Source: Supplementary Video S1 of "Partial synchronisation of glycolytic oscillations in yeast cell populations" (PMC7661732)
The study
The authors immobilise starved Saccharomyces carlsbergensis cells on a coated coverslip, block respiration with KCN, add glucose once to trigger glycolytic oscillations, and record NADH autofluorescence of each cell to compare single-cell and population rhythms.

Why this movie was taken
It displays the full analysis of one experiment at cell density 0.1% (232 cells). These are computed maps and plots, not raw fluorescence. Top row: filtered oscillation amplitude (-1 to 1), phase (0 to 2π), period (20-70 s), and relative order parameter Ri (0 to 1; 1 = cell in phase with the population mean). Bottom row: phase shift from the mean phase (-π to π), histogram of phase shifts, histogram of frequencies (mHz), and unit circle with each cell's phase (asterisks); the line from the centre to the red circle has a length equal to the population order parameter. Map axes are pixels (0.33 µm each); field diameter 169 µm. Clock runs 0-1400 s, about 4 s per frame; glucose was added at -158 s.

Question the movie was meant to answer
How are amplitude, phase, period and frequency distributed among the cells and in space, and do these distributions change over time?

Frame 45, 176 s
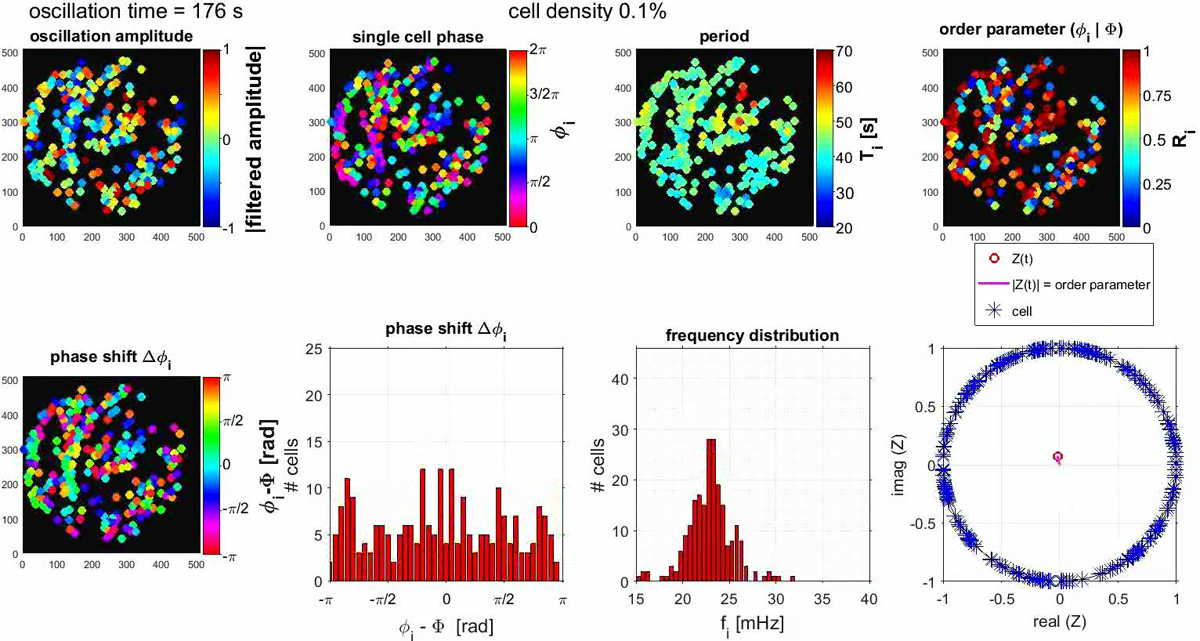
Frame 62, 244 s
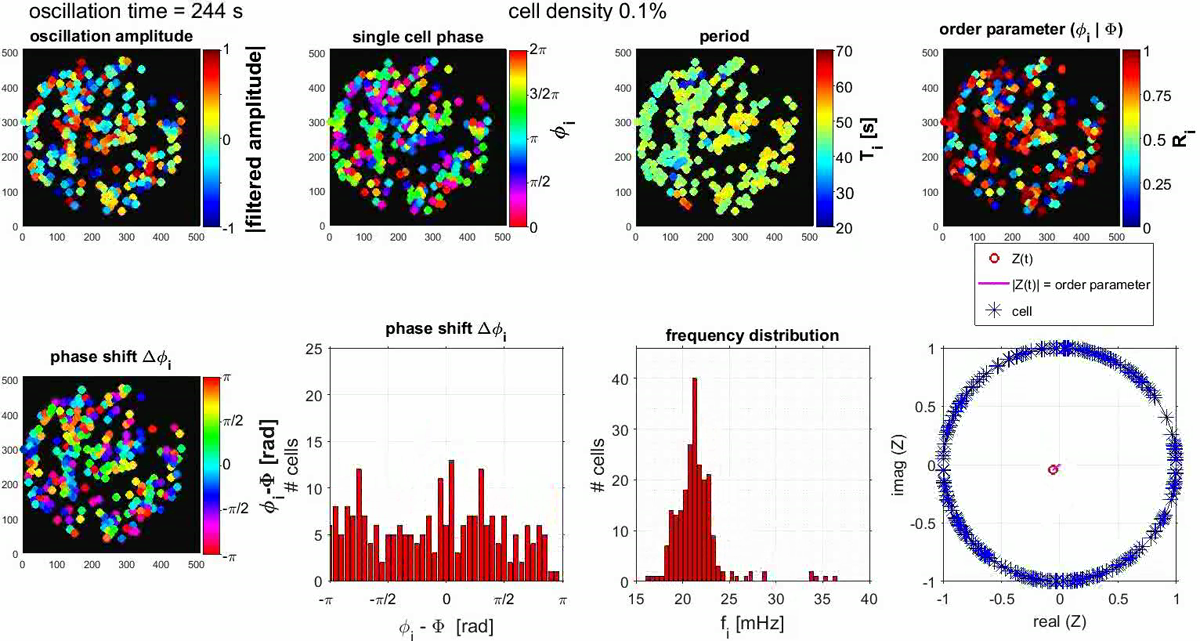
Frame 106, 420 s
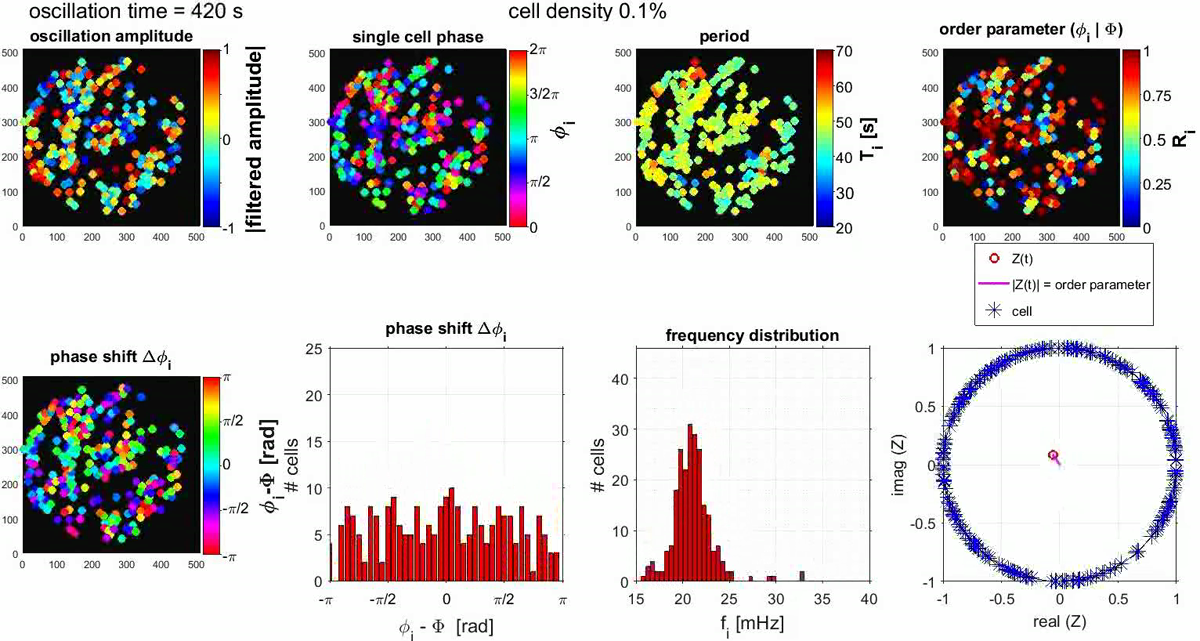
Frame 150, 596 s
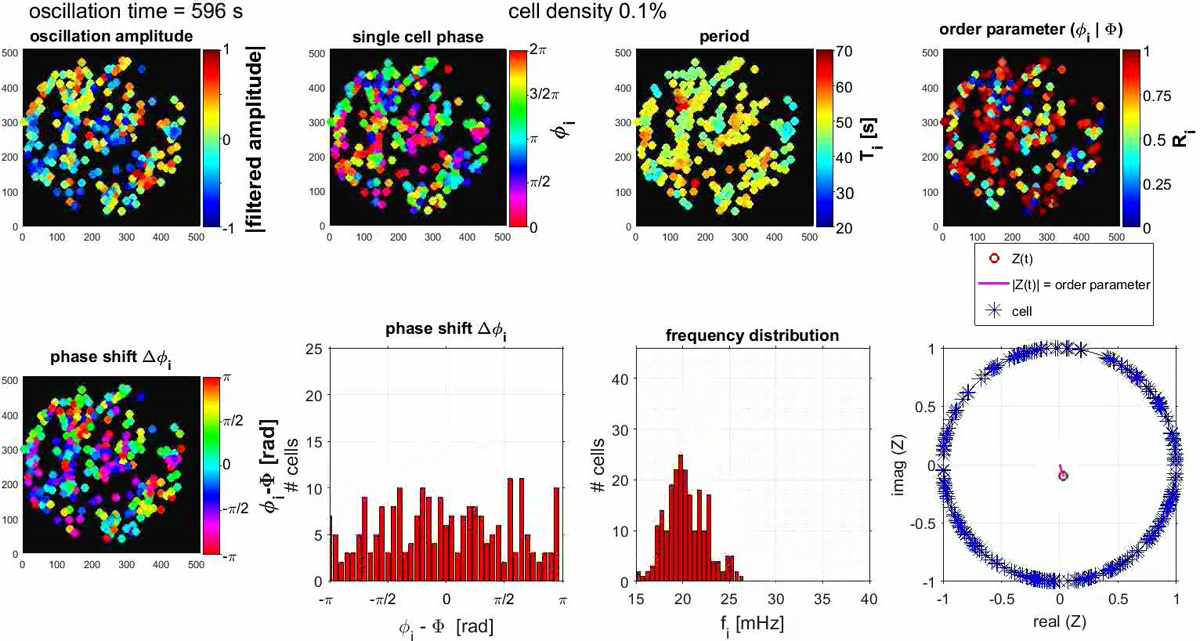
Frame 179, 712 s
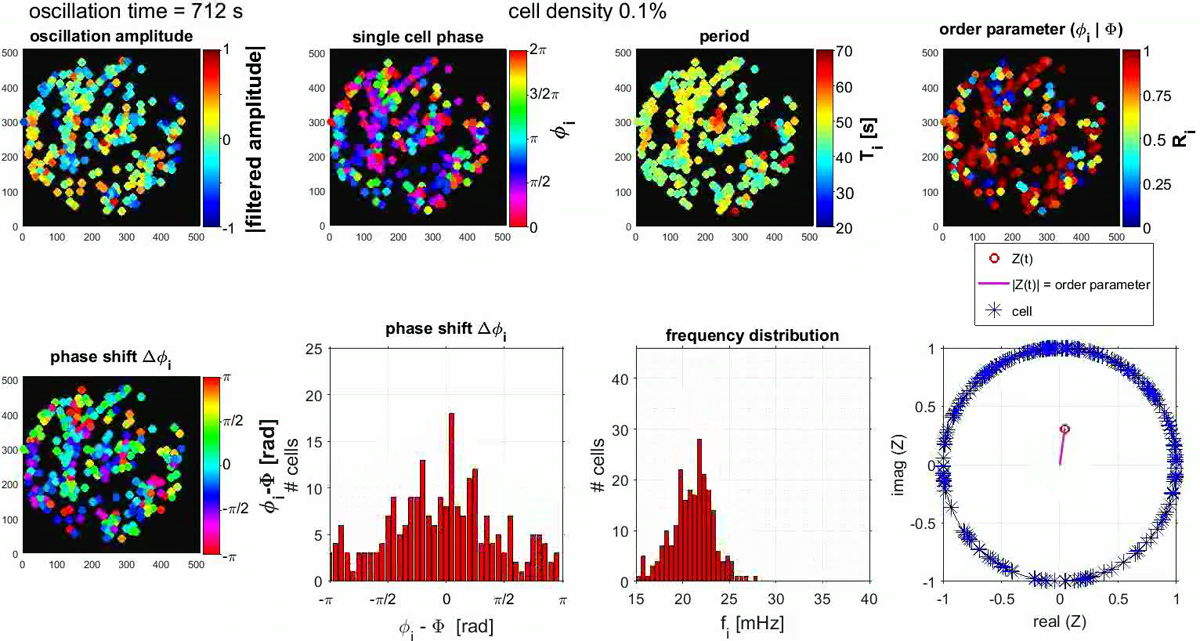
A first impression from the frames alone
Similarity of pace and agreement in phase are inversely related over the record. The frames show the narrowest frequency distributions (peaks of about 35-46 cells) at about 80-370 s, when phases fill the circle. The best phase agreement (840-1050 s) coincides with broad histograms, often peaking at 17-20 cells. Simple coupled-oscillator theory expects cells locked together to share a mean frequency. Inference: cells may be nudged in phase every cycle, giving variable instantaneous periods around a shared long-term period, or weak signals may make frequency estimates noisy without fully destroying phase. The two readings differ in whether multi-cycle mean frequencies converge.

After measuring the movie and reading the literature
Fading signals probably fake irregular pace in yeast
In one sparse yeast culture the cells' rhythms look more varied in pace just when they fall into step, but a denser culture shows the opposite, and the best available account is that fading signals make pace hard to measure.

Two limits first. Why the frequency histograms widen is untested, because the raw traces are not available, and the second movie does not show the amplitude dependence that my preferred cause would suggest.

In the 0.1% culture, cells seem most alike in pace when their timing is random. I read all 351 frequency histograms and the phase, period and amplitude of 209 of 232 cells; the rebuilt order parameter matches the plotted one (r=0.97). The endpoints hold: histogram spread is 2.1-2.6 mHz at 72-360 s and 3.9-4.6 mHz at 864-1080 s, when the order parameter is about 0.5-0.6. The inverse relation does not hold over the record. The widest histograms come after synchrony is lost, and from 800 s onward better synchrony goes with narrower histograms. In Video S4 (0.3%) histograms at order parameter 0.7-0.8 are no wider than before.

The proposed test, pace averaged over about three cycles, still shows widening across all cells of the 0.1% culture. It sits in 143 of 209 weak cells (1.78 to 4.35 mHz). Strong cells do not widen, but neither do they clearly converge: 94 of 178 lie within 1 mHz of the median before, 57 of 104 during. In the 0.3% culture they do: 108 of 180, then 117 of 133, and 120 then 167 of all 233.

The likeliest cause is that frequency is a slope taken over less than a cycle of a fading signal. A noise model reproduces much of the widening, though too little at synchrony. Against it, most of the amplitude correlation is shared drift (-0.95 raw, -0.39 differenced), spread rises even at matched amplitude, and the 0.3% culture shows no such link although its signal also decays. I put this at 0.6; real irregularity and cell-to-cell nudging remain possible.

Nudging itself is only weakly supported here. Average drift is back toward the group during synchrony in both movies, but per cell it is 125 of 209 against 112 before (0.3%: 162 against 116 of 233), and cells bunched at 904 s spread within 20-40 s (Fig. 9).

The source paper plots these widths in Figs 1d and 3a without discussing the widening. PMC3439430 already ties synchrony to narrow pace, and PMC4371117 shows entrainment by phase shifts. What is left is a late convergence of pace in one 0.3% experiment. Verdict: probably an estimation effect over ordinary behaviour.

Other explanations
(1) Entrainment nudges around a shared mean pace. FOR: in S1 drift one 44-s gap later depends negatively on phase lead at 640-860 s (-0.15 [-0.21,-0.06]) and 800-1060 s (-0.14 [-0.21,-0.06]), not before or after; in S4 -0.18 and -0.17 at 560-860 s. Of cells near the mean phase at 820 s, 59 of 70 are within 90 degrees of it 180 s later. AGAINST: counted per cell, only 125 of 209 S1 cells drift back during synchrony versus 112 of 209 before (S4: 162 versus 116 of 233). The 36 cells near the mean at 500 s, before synchrony, stay near it as well (31 of 36 at 180 s). Others move in at the same time, 86 to 114 of 139 from 820 s, but only 88 to 95 of 120 from 904 s. S4 has POSITIVE slopes at 300-500 s (+0.12) and none at 800-1000 s although R is 0.74. Any lasting phase concentration implies a negative slope. Fig. 9 and my repeat show cells bunched at 904 s spreading within 20-40 s to about the population spread (R 0.96 to 0.73), as noisy phases or weak locking would. As main cause of the widening 0.15. 
(2) Real loss of regularity as glucose runs out. FOR: matched-amplitude rise. AGAINST: inseparable from noise without raw traces. 0.2. 
(3) Lasting detuning at synchrony. AGAINST: R stays near 0.5 or above for about 200 s. FOR: all-cell multi-cycle spread does widen. 0.03. 
(4) Decoding artefact. AGAINST: histograms, period map and phases agree. 0.02.

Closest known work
Nearest: PMC7661732 (source, opened): same data and histograms; early frequency narrowing, then phase synchrony; no multi-cycle or amplitude-split spread. PMC3439430 (passages opened): dense S. carlsbergensis populations lie in a narrow frequency band that widens below 0.3% density, and period spread and order parameter mark the same transition; this is the ordinary relation, compared between experiments. PMC4371117 (passages opened): single yeast cells entrained by periodic cyanide removal synchronise by phase-dependent phase shifts with frequency distributions largely unaffected; external forcing, not self-synchronisation. What is left as new: only that multi-cycle spread narrows within one 0.3% experiment as phases align, and that the 0.1% widening sits in weak cells. PMC3973360 and PMC4022488 were seen only as search results.

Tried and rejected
First Z(t) extraction picked up compression noise from asterisks (false R 0.86); redone on red pixels. Zero-gap restoring regression: -0.27 at 1100-1300 s where gapped slopes are zero, i.e. noise regression. 44-s and 92-s slopes were too noisy. Withdrawn from my first draft: 'amplitude decays less before locking in S4' (normalised envelopes are similar, a check, and Fig. S6 decays from the start); S1 pace convergence (57 of 104 versus 94 of 178 strong cells); the raw -0.95 as strong evidence (mostly shared drift); 'restoring drift absent before synchrony' for S4 (it is positive). Not run: a null model of uncoupled cells for the restoring slope, and any test on raw fluorescence. Late S4 windows are edge-truncated. Strong-cell subsets are selected and small.

